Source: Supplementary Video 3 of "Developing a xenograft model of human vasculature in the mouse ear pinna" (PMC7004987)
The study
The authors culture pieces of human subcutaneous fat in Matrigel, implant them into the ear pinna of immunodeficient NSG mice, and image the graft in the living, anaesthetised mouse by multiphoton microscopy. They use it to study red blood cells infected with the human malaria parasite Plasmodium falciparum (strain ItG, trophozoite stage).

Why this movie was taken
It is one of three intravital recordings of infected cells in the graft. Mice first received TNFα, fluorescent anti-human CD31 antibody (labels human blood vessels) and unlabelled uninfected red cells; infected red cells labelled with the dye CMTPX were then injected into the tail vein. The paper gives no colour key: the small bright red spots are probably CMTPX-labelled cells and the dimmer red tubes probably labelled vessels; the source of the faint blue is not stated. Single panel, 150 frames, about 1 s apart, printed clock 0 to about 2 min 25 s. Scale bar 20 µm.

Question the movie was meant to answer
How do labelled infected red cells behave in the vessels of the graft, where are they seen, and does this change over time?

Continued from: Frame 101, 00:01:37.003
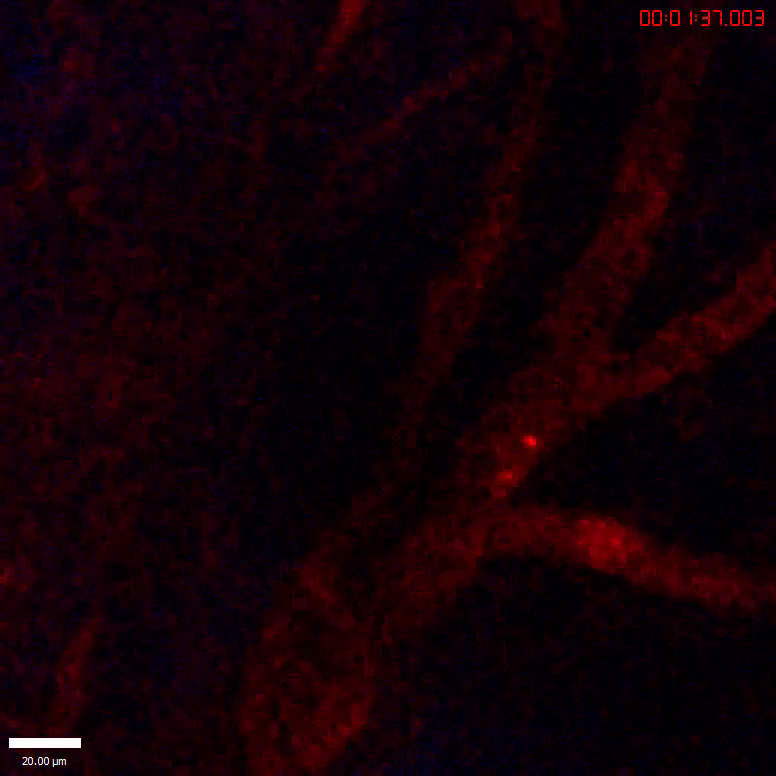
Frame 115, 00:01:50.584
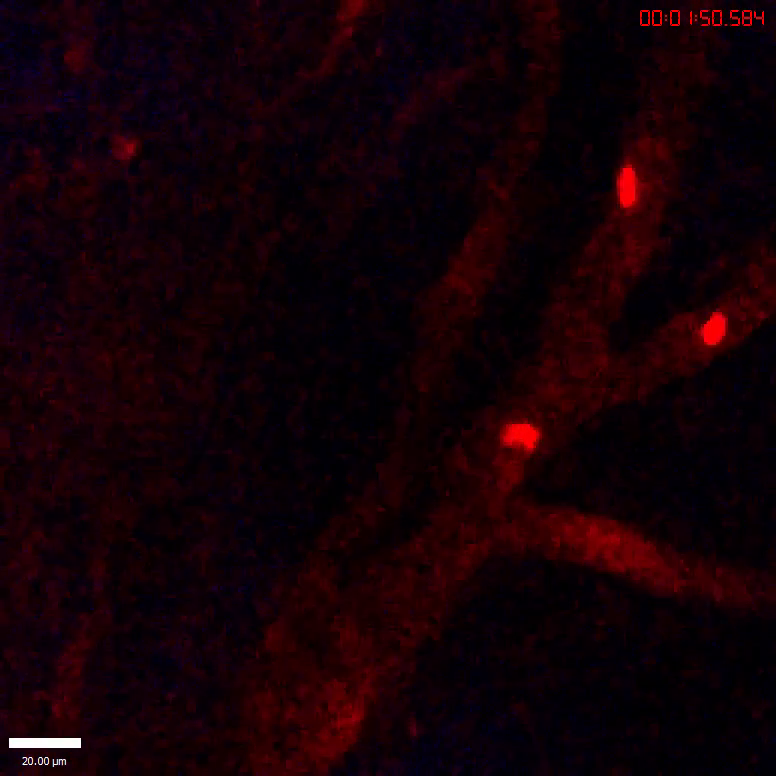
The long-held site has probably captured a larger infected cell or small cluster, the first clear sign that it can retain another body. The small body still sat alone there at 1:45.7, after about 106 s. At 1:46.7 the bright area on that spot had grown nearly fourfold, and by 1:48.6 it was a mass roughly 10 × 8 µm spreading toward the lumen. It still holds that place at 1:50.6, about 4 s after arrival. Passers usually left within 1 s, so this one was at least slowed. It may be binding receptor-rich endothelium through PfEMP1 or snagging on the first body. The two-step growth would fit two cells arriving in turn, but one cell turning or coming into focus could look similar. The original cannot be resolved beneath it, and 4 s does not prove firm adhesion.

The companion I suggested faded after 1:38, but its faint streak never quite disappeared, so it may have slipped out of focus rather than detached.

Meanwhile both arms remain perfused. Right-hand-arm flow direction is unclear: bodies at the fork and then along that arm lay progressively farther out from 1:39.9 to 1:41.9, whereas a pair at 1:45.7 and 1:46.7 lay progressively nearer the fork. Each set may be separate cells. New bodies now lie in both arms, so the mass is not blocking delivery there.

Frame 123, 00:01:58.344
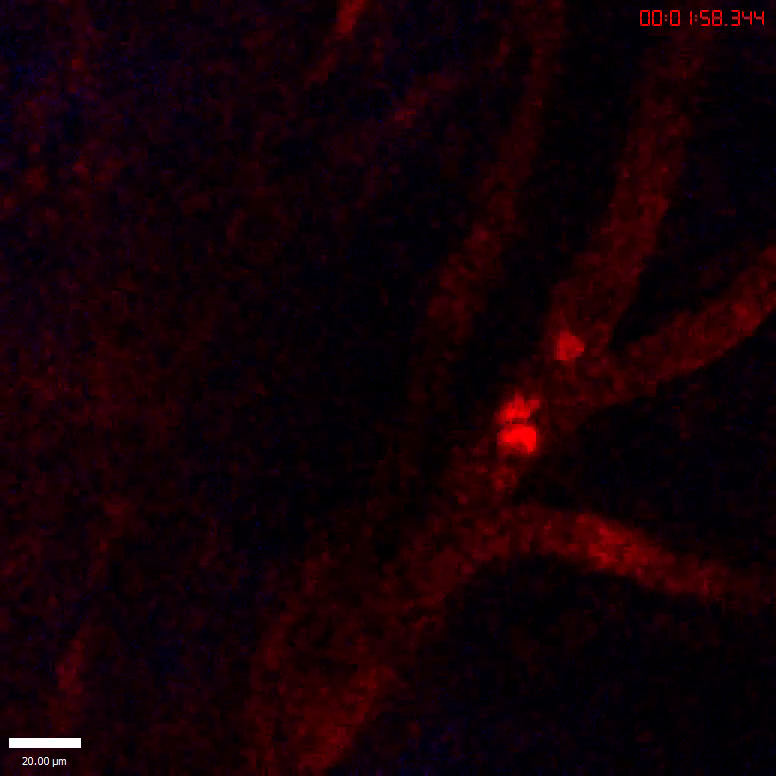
The site below the fork now looks like a true point of retention for the larger infected cell or cluster: the bright mass has kept its position within about 1–1.5 µm for roughly 10 s, while bodies in both arms each came and went. This strengthens the case for firm holding, through PfEMP1–receptor bonds or snagging on the original body, which remains hidden if it is still there. At 1:56.4 a labelled body lay in the trunk just beyond the mass, toward the broad end, and was gone a second later, so cells can still get past it.

Within the last second, a second, ragged body appeared about 8 µm from the mass on its fork side, and a third, dimmer one at the base of the upper arm, about 29 µm away. They may be cells slowing behind the obstruction; if so, that would suggest flow from fork to trunk, in line with venule-like convergence. The ragged outline and straight gap could equally come from a moving cell caught during scanning, so a growing cluster is not yet shown.

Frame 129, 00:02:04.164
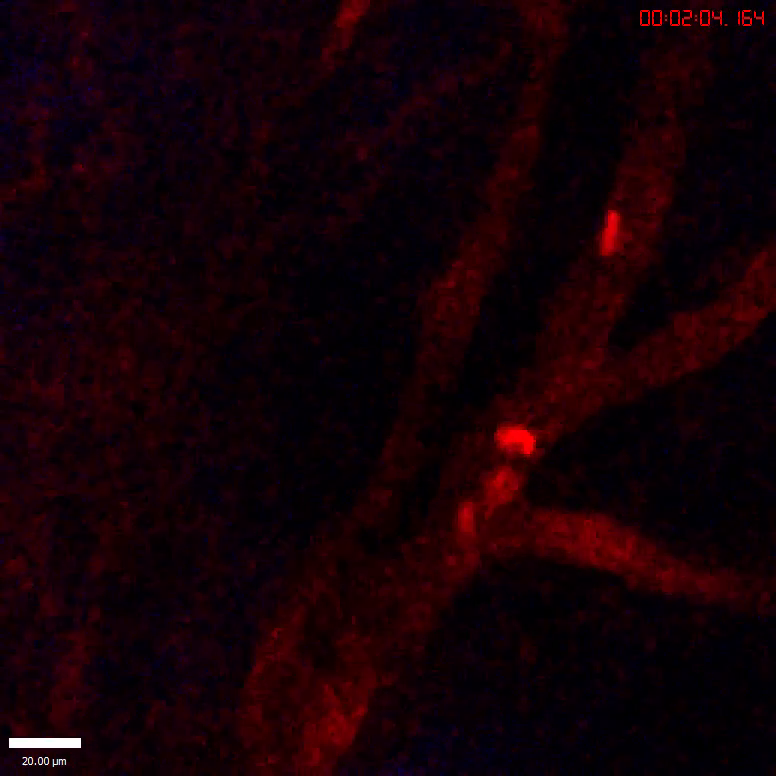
The site below the fork is still holding the bright cell or cluster, now for nearly 16 s within about 2 µm of one spot, while some neighbours keep moving. The ragged body touching its fork side and the one at the base of the upper arm were both gone within 1 s, so they were passing cells, not a growing jam.

On the opposite side, toward the side branch, a dim tail joined to the mass at 2:01.3 became a separate-looking body by 2:02.2, and it has stayed about 13 µm away for 2 s. A faint trace lay there beforehand, where the earlier companion faded, so a second retained cell drifting through focus is plausible again. It could also be a tethered cell stretched downstream, or a new arrival sheltering in slower flow. A tail on this side hints at drainage from fork to broad end, but is not proof.

New bodies near the side-branch mouth and in the upper arm are too recent to judge, but show that labelled cells still reach the network.

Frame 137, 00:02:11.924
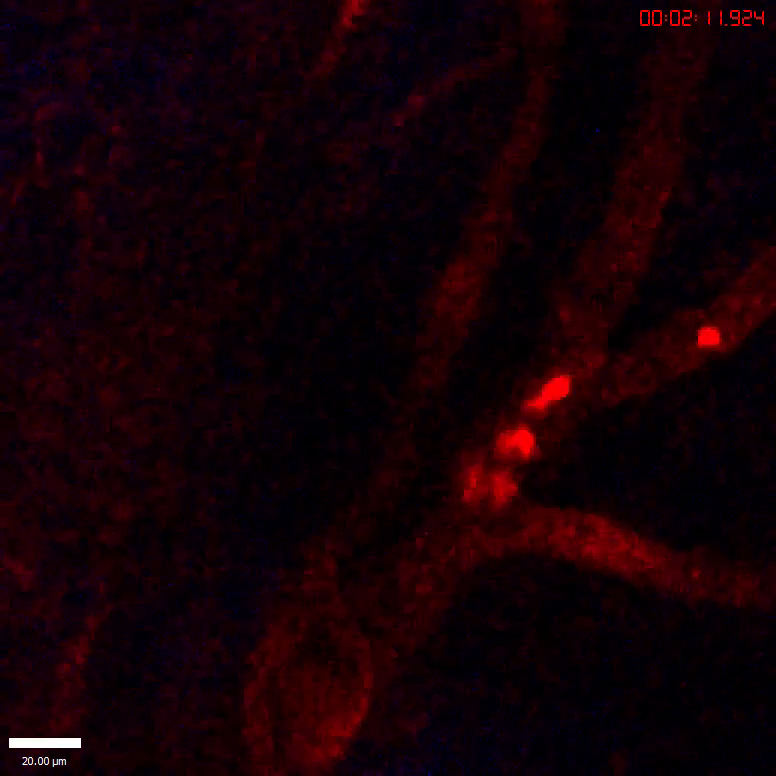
The endothelium below the fork now probably holds two labelled bodies. The bright cell or cluster has stayed within about 2–2.5 µm of its arrival spot for some 23 s. The dimmer body about 13 µm away, toward the side branch, has stayed within roughly 2–3 µm for nearly 10 s in every frame. A second retained cell is now the better reading, though a tether to the first, or shelter in its slower flow, remains possible. Two holds this close suggest a receptor-rich patch or locally slow flow.

Flow direction in the arms is still unsettled. A body in the upper arm at 2:04.2 was followed by one about 30 µm nearer the fork at 2:05.1, and one in the right-hand arm shifted about 8 µm forkward between 2:07.1 and 2:08.0; both fit venule-like convergence. But upper-arm bodies at 2:06.1 and 2:07.1 lay successively farther from the fork, by about 7 and 4 µm. Cells probably replace one another between frames, so such pairs cannot decide. None stayed, so flow continues past the holds.

A new elongated body on the fork side of the mass, and a dim one beside the companion, are too recent to judge.

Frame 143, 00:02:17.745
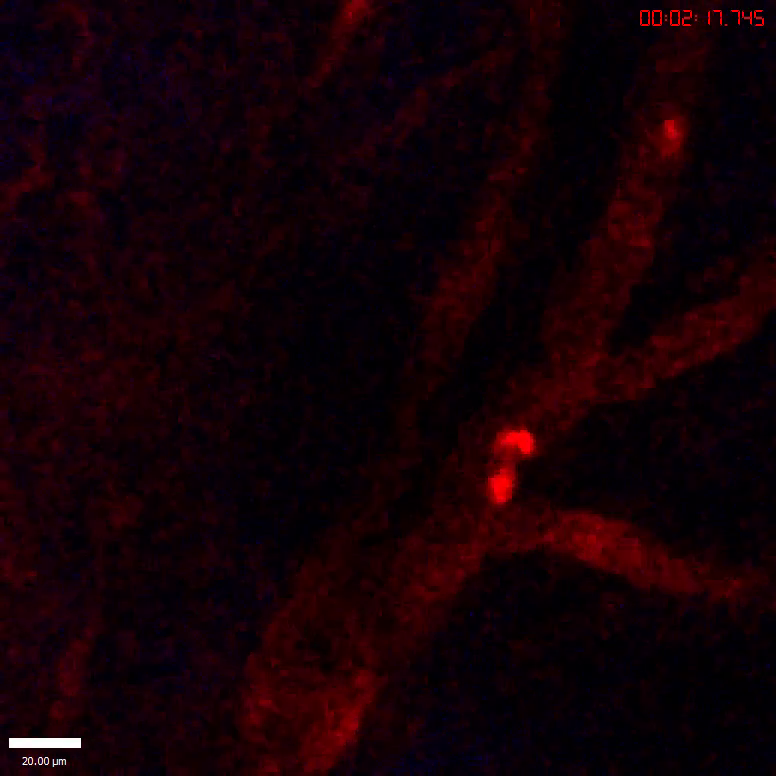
The site below the fork is keeping both labelled bodies while blood still gets past them. The larger cell or cluster has held for about 29 s, within about 2–3 µm of its arrival spot, and its companion, about 13 µm away, for nearly 16 s. The companion has also become compact and about as bright as its neighbour, while its area has hardly changed. It probably moved into focus, perhaps by settling against the wall; gaining another cell should have enlarged it. Holding through this change favours its own attachment, though a tether is not excluded.

The dim body beside the companion and the elongated one on the fork side left within 1 s, so they were passing. At 2:15.8 a string of fragments lay on the companion's lumen side and was gone within 1 s, which shows that the trunk is not plugged.

Direction remains uncertain: a body at the base of the upper arm was followed by one about 16 µm nearer the trunk, but a right-hand-arm pair shifted about 19 µm away from the fork. Either pair could be two cells.

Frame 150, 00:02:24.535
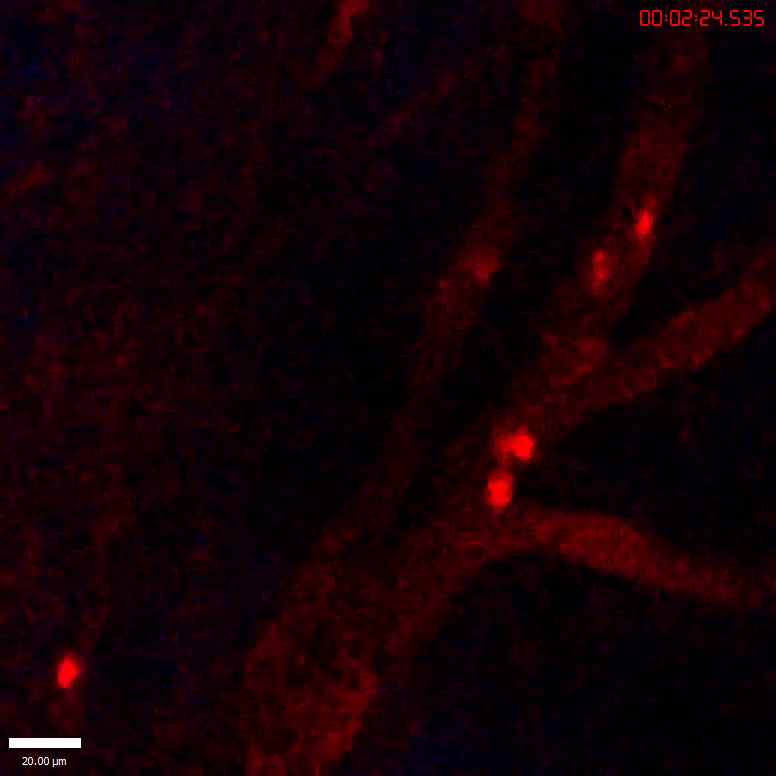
The endothelium has probably gained a third holding site in the upper arm. The labelled body there moved about 24 µm toward the fork by 2:18.7, if it is the one seen a second earlier, then stayed beside the wall within about 2–3 µm in every frame, for nearly 6 s. Arrest or very slow rolling fits better than passage, though 6 s is short.

Below the fork, the larger body has held for about 36 s and its companion for 22 s. The larger one shows a compact part and a dimmer lobe, suggesting at least two cells. Two bodies on its fork side at 2:21.6 did not stay.

Upper-arm flow may run toward the trunk, but it is not settled: two pairs of sightings shifted forkward by about 10 and 5 µm within 1 s, whereas bodies at 2:21.6, 2:22.6 and 2:23.6 lay successively farther from the fork. Cells arriving in quick succession would look like this.

Across the movie, most infected cells passed, while retention was rare at first, then grew near one site. Delivery grew too: passers crossed the main network in 20 of the last 30 frames, against 9 of the first 30. PfEMP1 binding TNFα-activated endothelium would explain the holding, but slow flow and greater supply could contribute, and none was tested here.

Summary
The mouse circulation delivers probable CMTPX-labelled infected cells to a branching network in the graft. The dim vessel signal fills the tubes evenly, so it probably marks the lumen at least in part and does not prove a human lining. Most cells pass: bodies beside the fork at 0:40 and in the right-hand arm at 1:17 left within 1 s. Two cells could be followed along the thinner vessel (1:05 to 1:29) at roughly 8–35 µm/s toward the broad end. Flow direction in the trunk and both arms stays unresolved.

One small body, perhaps a cell or fragment, stayed just below the fork from time zero to 1:45. It shifted about 3.5 µm by 1:22, then stopped; the adjacent wall moved the same way, which explains much of the shift. At 1:46 a larger cell or cluster took over this site and remained to 2:24. A companion appeared beside it faintly at 1:29 and clearly from 2:02, and an upper-arm body held from 2:18. PfEMP1 binding to TNFα-activated endothelium probably explains the holding, but the movie shows no receptor, and slow flow may contribute.

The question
Partly answered. Labelled cells mostly flow through both arms, the trunk, the thinner vessel and a few faint vessels outside the network (0:40, 1:17). None was seen inside the side branch. A minority are retained, mainly below the fork on the side-branch side of the trunk (0:00 to 2:24). Retention increased from one small body to two larger ones there (1:58, 2:24), plus a possible third site held only about 6 s. Delivery also increased, from passers in 9 of the first 30 frames to 20 of the last 30, so the endothelium need not have become stickier. Rolling was suspected at the broad end (1:24 to 1:28), but the steady 6–7 µm/s there is much faster than the roughly 0.1–1.2 µm/s of a cell moving along a wall in another recording of the study (Video 1), and slow flow can explain it.

One field, with one frame per second and one focal plane, cannot give a capture rate, and without labelled uninfected cells it cannot show that holding is infection-specific.

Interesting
Retention clustered. The later cells below the fork stopped on or within about 13 µm of the first body. In another recording (Video 2), bodies also gather along one wall and a small held body is later covered by a larger one. This could mark a receptor-rich patch, slow flow, or an early arrest that seeds others. The clustering is fairly clear, its cause unknown. Blocking ICAM-1 or CD36, mapping both receptors, and injecting labelled uninfected cells would separate these.

Near misses were common. Several cells came within about 8–12 µm of the first held body (0:04, 0:43, 0:46, 1:32) and left within 1–2 s, before one stayed at 1:46. Capture may need direct wall contact, or simply enough attempts. Confidence is moderate, because depth is unknown. Fast volume imaging, scoring wall contact for each passer, would test it.

Adjacent vessels probably carry cells at different speeds: 8–35 µm/s in the thinner vessel, against roughly 80 µm/s or more for some upper-arm passers if they stayed in focus. Yet the firm holds lay in the trunk and upper arm, not in the slower vessel, so slow flow alone may not set where cells stop. Confidence is low, since few cells were seen in the thinner vessel. Line scans with a plasma dye, compared with arrests per passing cell, would test it.

